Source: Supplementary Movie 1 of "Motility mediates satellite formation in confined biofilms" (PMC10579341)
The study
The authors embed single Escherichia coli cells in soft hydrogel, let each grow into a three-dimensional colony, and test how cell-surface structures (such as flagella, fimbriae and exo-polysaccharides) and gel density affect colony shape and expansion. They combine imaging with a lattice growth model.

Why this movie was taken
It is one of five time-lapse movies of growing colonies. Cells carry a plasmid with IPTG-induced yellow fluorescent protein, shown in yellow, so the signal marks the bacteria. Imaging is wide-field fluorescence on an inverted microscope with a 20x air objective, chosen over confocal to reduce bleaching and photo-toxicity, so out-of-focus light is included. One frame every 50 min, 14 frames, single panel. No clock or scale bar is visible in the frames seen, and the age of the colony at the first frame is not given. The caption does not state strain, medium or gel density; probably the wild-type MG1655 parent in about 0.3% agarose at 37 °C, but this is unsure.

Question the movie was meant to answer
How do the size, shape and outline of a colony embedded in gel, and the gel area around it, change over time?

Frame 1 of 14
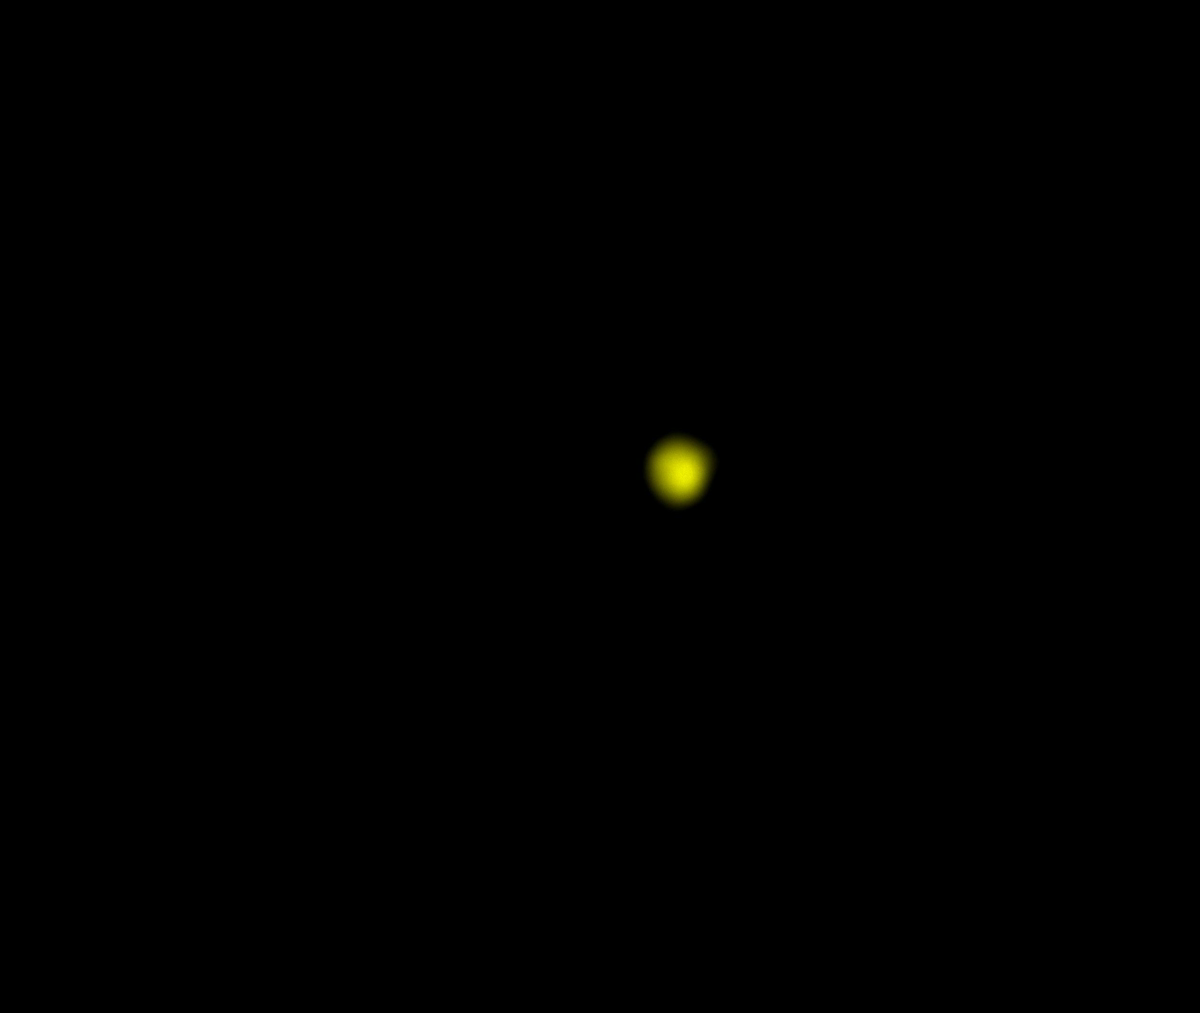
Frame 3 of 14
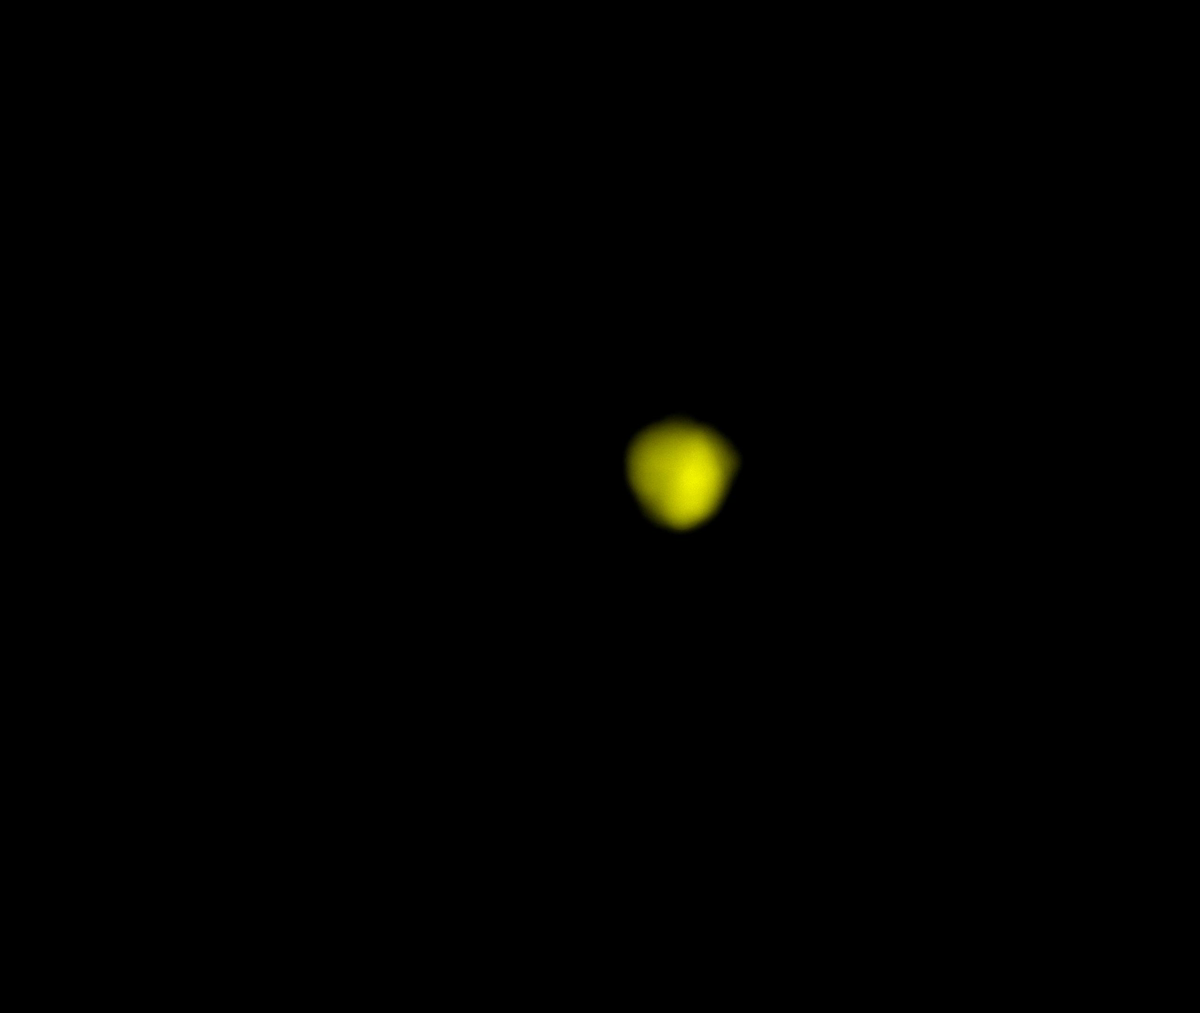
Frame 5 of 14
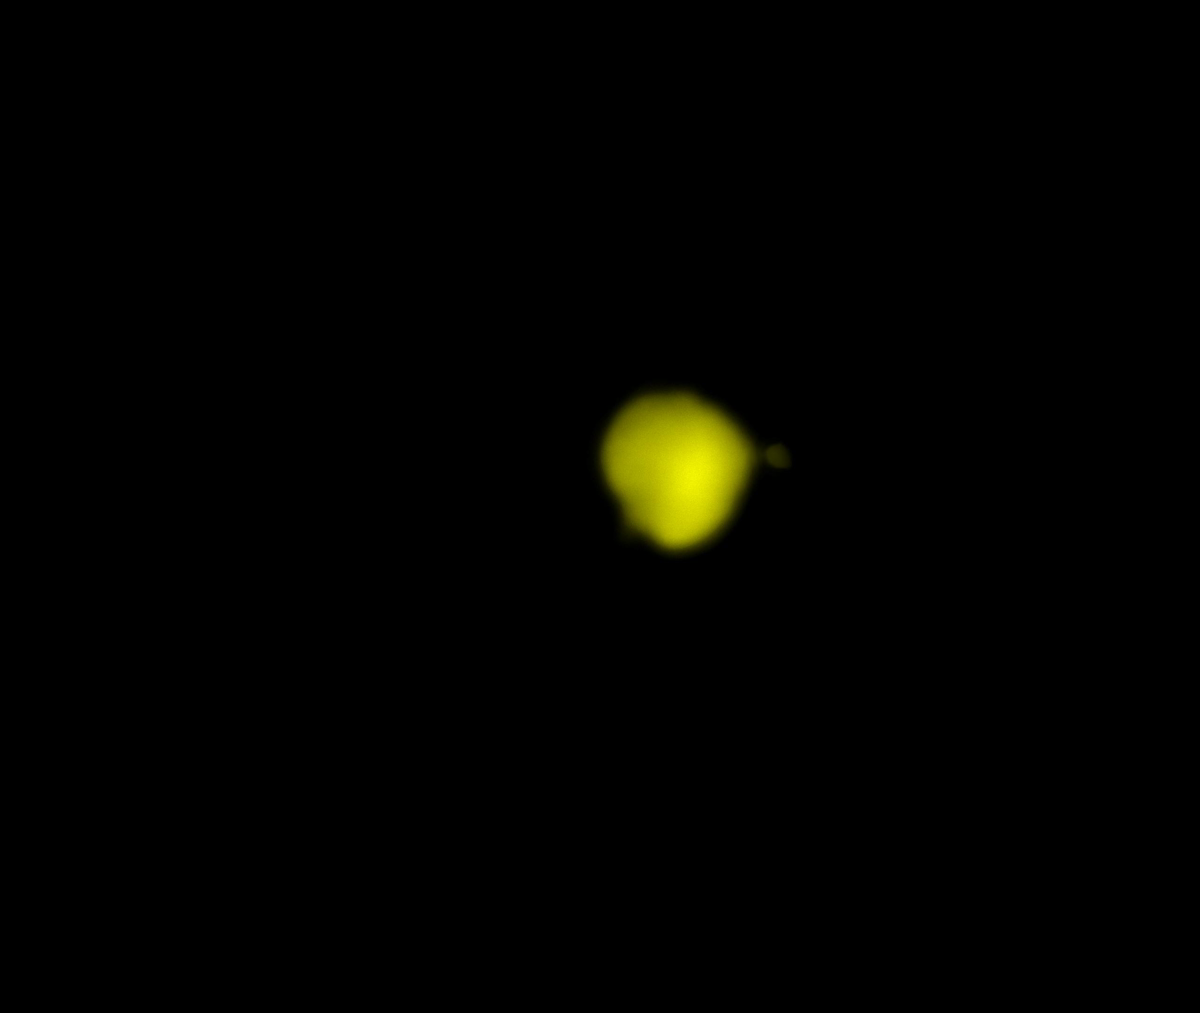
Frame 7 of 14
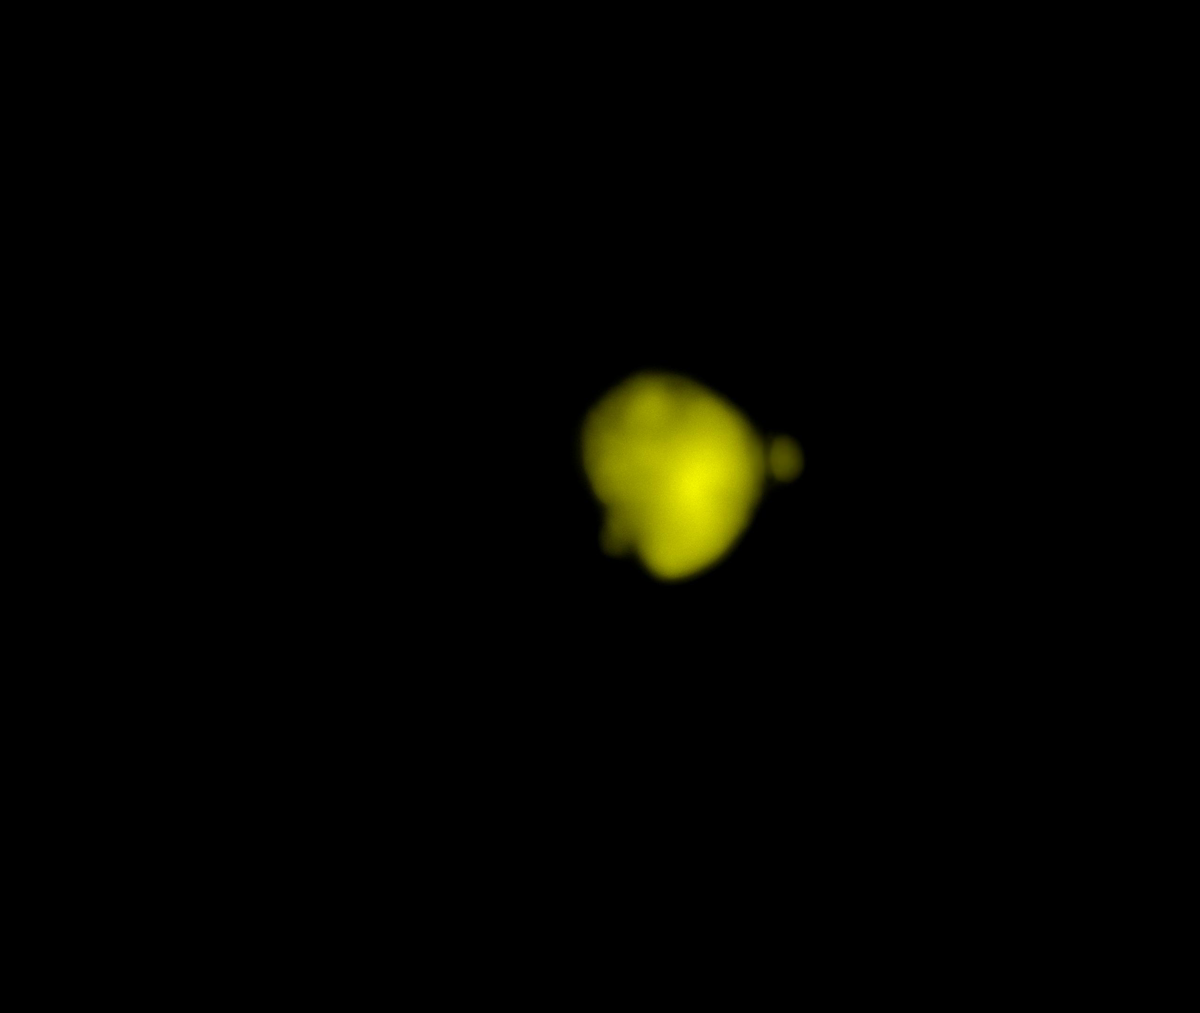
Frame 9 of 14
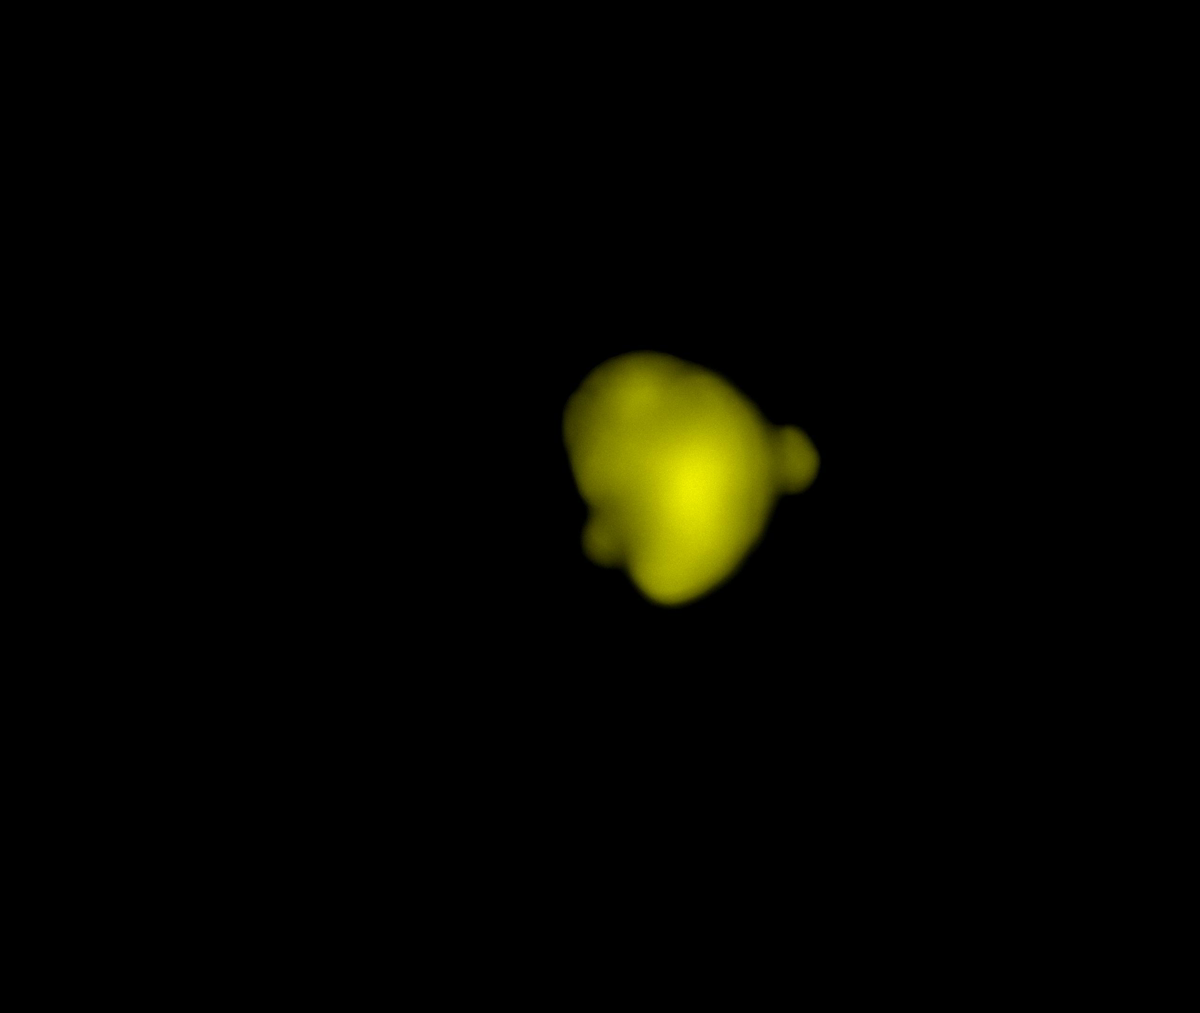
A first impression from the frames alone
The breakout looks like a jump followed by a stall, but a hidden satellite that grew into view is not excluded. Between frames 4 and 5 the outermost YFP on this side moves out by about four normal front steps. In the next step the patch tip moves less than half a normal step while its YFP strengthens clearly, and its inner edge stays almost still. Fast gel fracture that fills with a thin sheet of cells and then arrests, followed by thickening, would give this pattern. However, extrapolating the patch's later lengthening along the colony edge backward puts its start around frames 3-4. A thinner patch, or a cluster founded by a stray or second cell, could therefore have sat below the display's black level. The notes' argument that it was too fast for cell division assumes the patch was truly absent at frame 4. Similar patches in most companion colonies favour local escape over a chance neighbour.

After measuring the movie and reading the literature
Sudden bacterial outpost may have grown unseen first
A cluster of bacteria seems to jump out of a gel-embedded colony and then pause, but the pause disappears once the movie's shifting black level is allowed for, and the jump could be an older cluster becoming bright enough to see, although three similar clusters in sister movies brightened faster than that simple account easily explains.

What cannot be tested comes first: the raw frames 1-4 of this movie are not available, so whether a cluster was already at the patch site is inferred, not seen.

The first reader saw an E. coli colony in soft gel throw out a patch, which then paused, and warned that a hidden satellite was not excluded. The displayed jump is real: 37 px, about four normal steps, between frames 4 and 5. The pause is not robust. The frames have different black levels: about 16 more grey levels are removed in frame 4 than in frame 5, and about 9 more in frame 6. At a matched raw level the tip moves 8-11.5 px between frames 5 and 6, against a mean body step of about 11 px, at 3 of 3 levels tried. A stop after a fast crack is therefore not needed.

The jump may also be partly display. A patch that brightened 1.7-2.2-fold would have passed from hidden to visible, about the colony's own growth per step. In the only movie where a precursor can be looked for, movie 5, there is one. Its sudden frame-6 patch is preceded by a faint fan that ranks first of 72 directions in each of frames 2-5, though not in frame 1. The frame-6 clip would erase it.

The same sister movies also speak against a purely gradual story. Movie 5's patch then brightened 4.3-6.8-fold in one step, movie 4's at least about 5.8-fold, movie 2's about 2.9-fold. Growth allows about 1.7-fold in minimal and 3.5-fold in rich medium (doubling times). So in 2 of 3 companions something more than clipping and division is needed: more cells arriving, cells filling in, or a change of depth. These ratios assume a linear display. For the main patch, clipping and growth suffice, marginally so in minimal medium.

I put an earlier-founded satellite at about 60%, fast multi-cell arrival at 20%, a gel crack at 10% and depth or focus at 9%. A chance neighbour is very unlikely at 10 cells per ml (my estimate). Origin from the colony and the role of flagella are not tested here; the paper's mutant lacking flagella made no satellites (0 of 21).

The paper already cites these movies for satellites forming and merging, and proposes escape, stalling and growth of single cells. What is left is a caution that visible onset is not founding, and an open question about the fast brightening. Minute-scale z-stacks with fixed scaling would answer it; a two-colour mix would test descent.

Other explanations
1. Fast multi-cell escape, or continued arrival of motile cells, within 50 min (about 20%). For: the fast brightening in 2 of 3 companion patches beyond even the LB rate; movie 5's diffuse fan before the dense patch; by an inferred 0.69 µm pixel the frame-5 patch is about 15 µm wide, too big for one fresh arrival. Against: authors saw no collective detachment; in the main movie growth is enough.
2. Gel crack filled by a cell sheet, then arrest (about 10%). For: one large step, nearly fixed inner edge, blunt corner pointing there from frame 2. Against: the arrest vanishes at matched raw level; the paper found no satellites in the non-flagellated mutant (0 of 21). No gel signal tests it.
3. Out-of-plane patch or focus change (about 9%). Edge profiles of frames 4-6 match well, so large defocus is unlikely; a patch at another depth is not excluded.
4. Unrelated seed cell (under 1%). At about 10 cells per ml I estimate 4 in 100,000 colonies would have one within 100 µm; 4 of 5 movies show detached patches. A cell left beside the founder is not excluded.
5. Drift or saturation: rejected. Centroid x 677-678 px in frames 4-6; few pixels at maximum.

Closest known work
Nearest: PMC10579341 (opened, source): same movies, phenomenon and proposed mechanism. Left as new: only the timing caution (visible onset is not founding), the loss of the stall after correction, and an unexplained fast brightening.
PMC6502825 (opened, passages): single E. coli hop and are trapped in 3D porous media; hops of a few µm and traps up to about 40 s, so not colony outposts.
PMC10958774 (opened, passages): same group, 3D two-colour colonies of a non-motile strain; seed clusters merge; no motile satellites.
PMC4208374 (not opened, abstract): E. coli microcolonies invading agarose mechanically from a hard surface; relevant to the crack rival.
Searches for fracture or cavitation by colonies gave no close match; that search was limited.

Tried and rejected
Looking for a precursor in brightened frames 1-4 of the main movie: background is zero, so a negative means nothing.
Explaining all movies by clipping and growth alone: rejected by movies 4 and 5. Explaining movie 2's onset by a changed clip: rejected, change only 2.6 levels (which then stopped on a script error; rest rerun).
Inferring the medium from early growth: rejected, since Fig. S1 shows similarly fast apparent early growth in minimal medium.
Movie 5 frame 1 as evidence: negative (rank 40 of 72).
Brightness ratios assume a linear display and one black offset per frame, fitted at colony edges; this is not independently checked.
Pixel size of 0.69 µm is inferred (6.5 µm camera, 2560 x 2160 shrunk to 1200 x 1013, 20x); the movie has no scale bar.

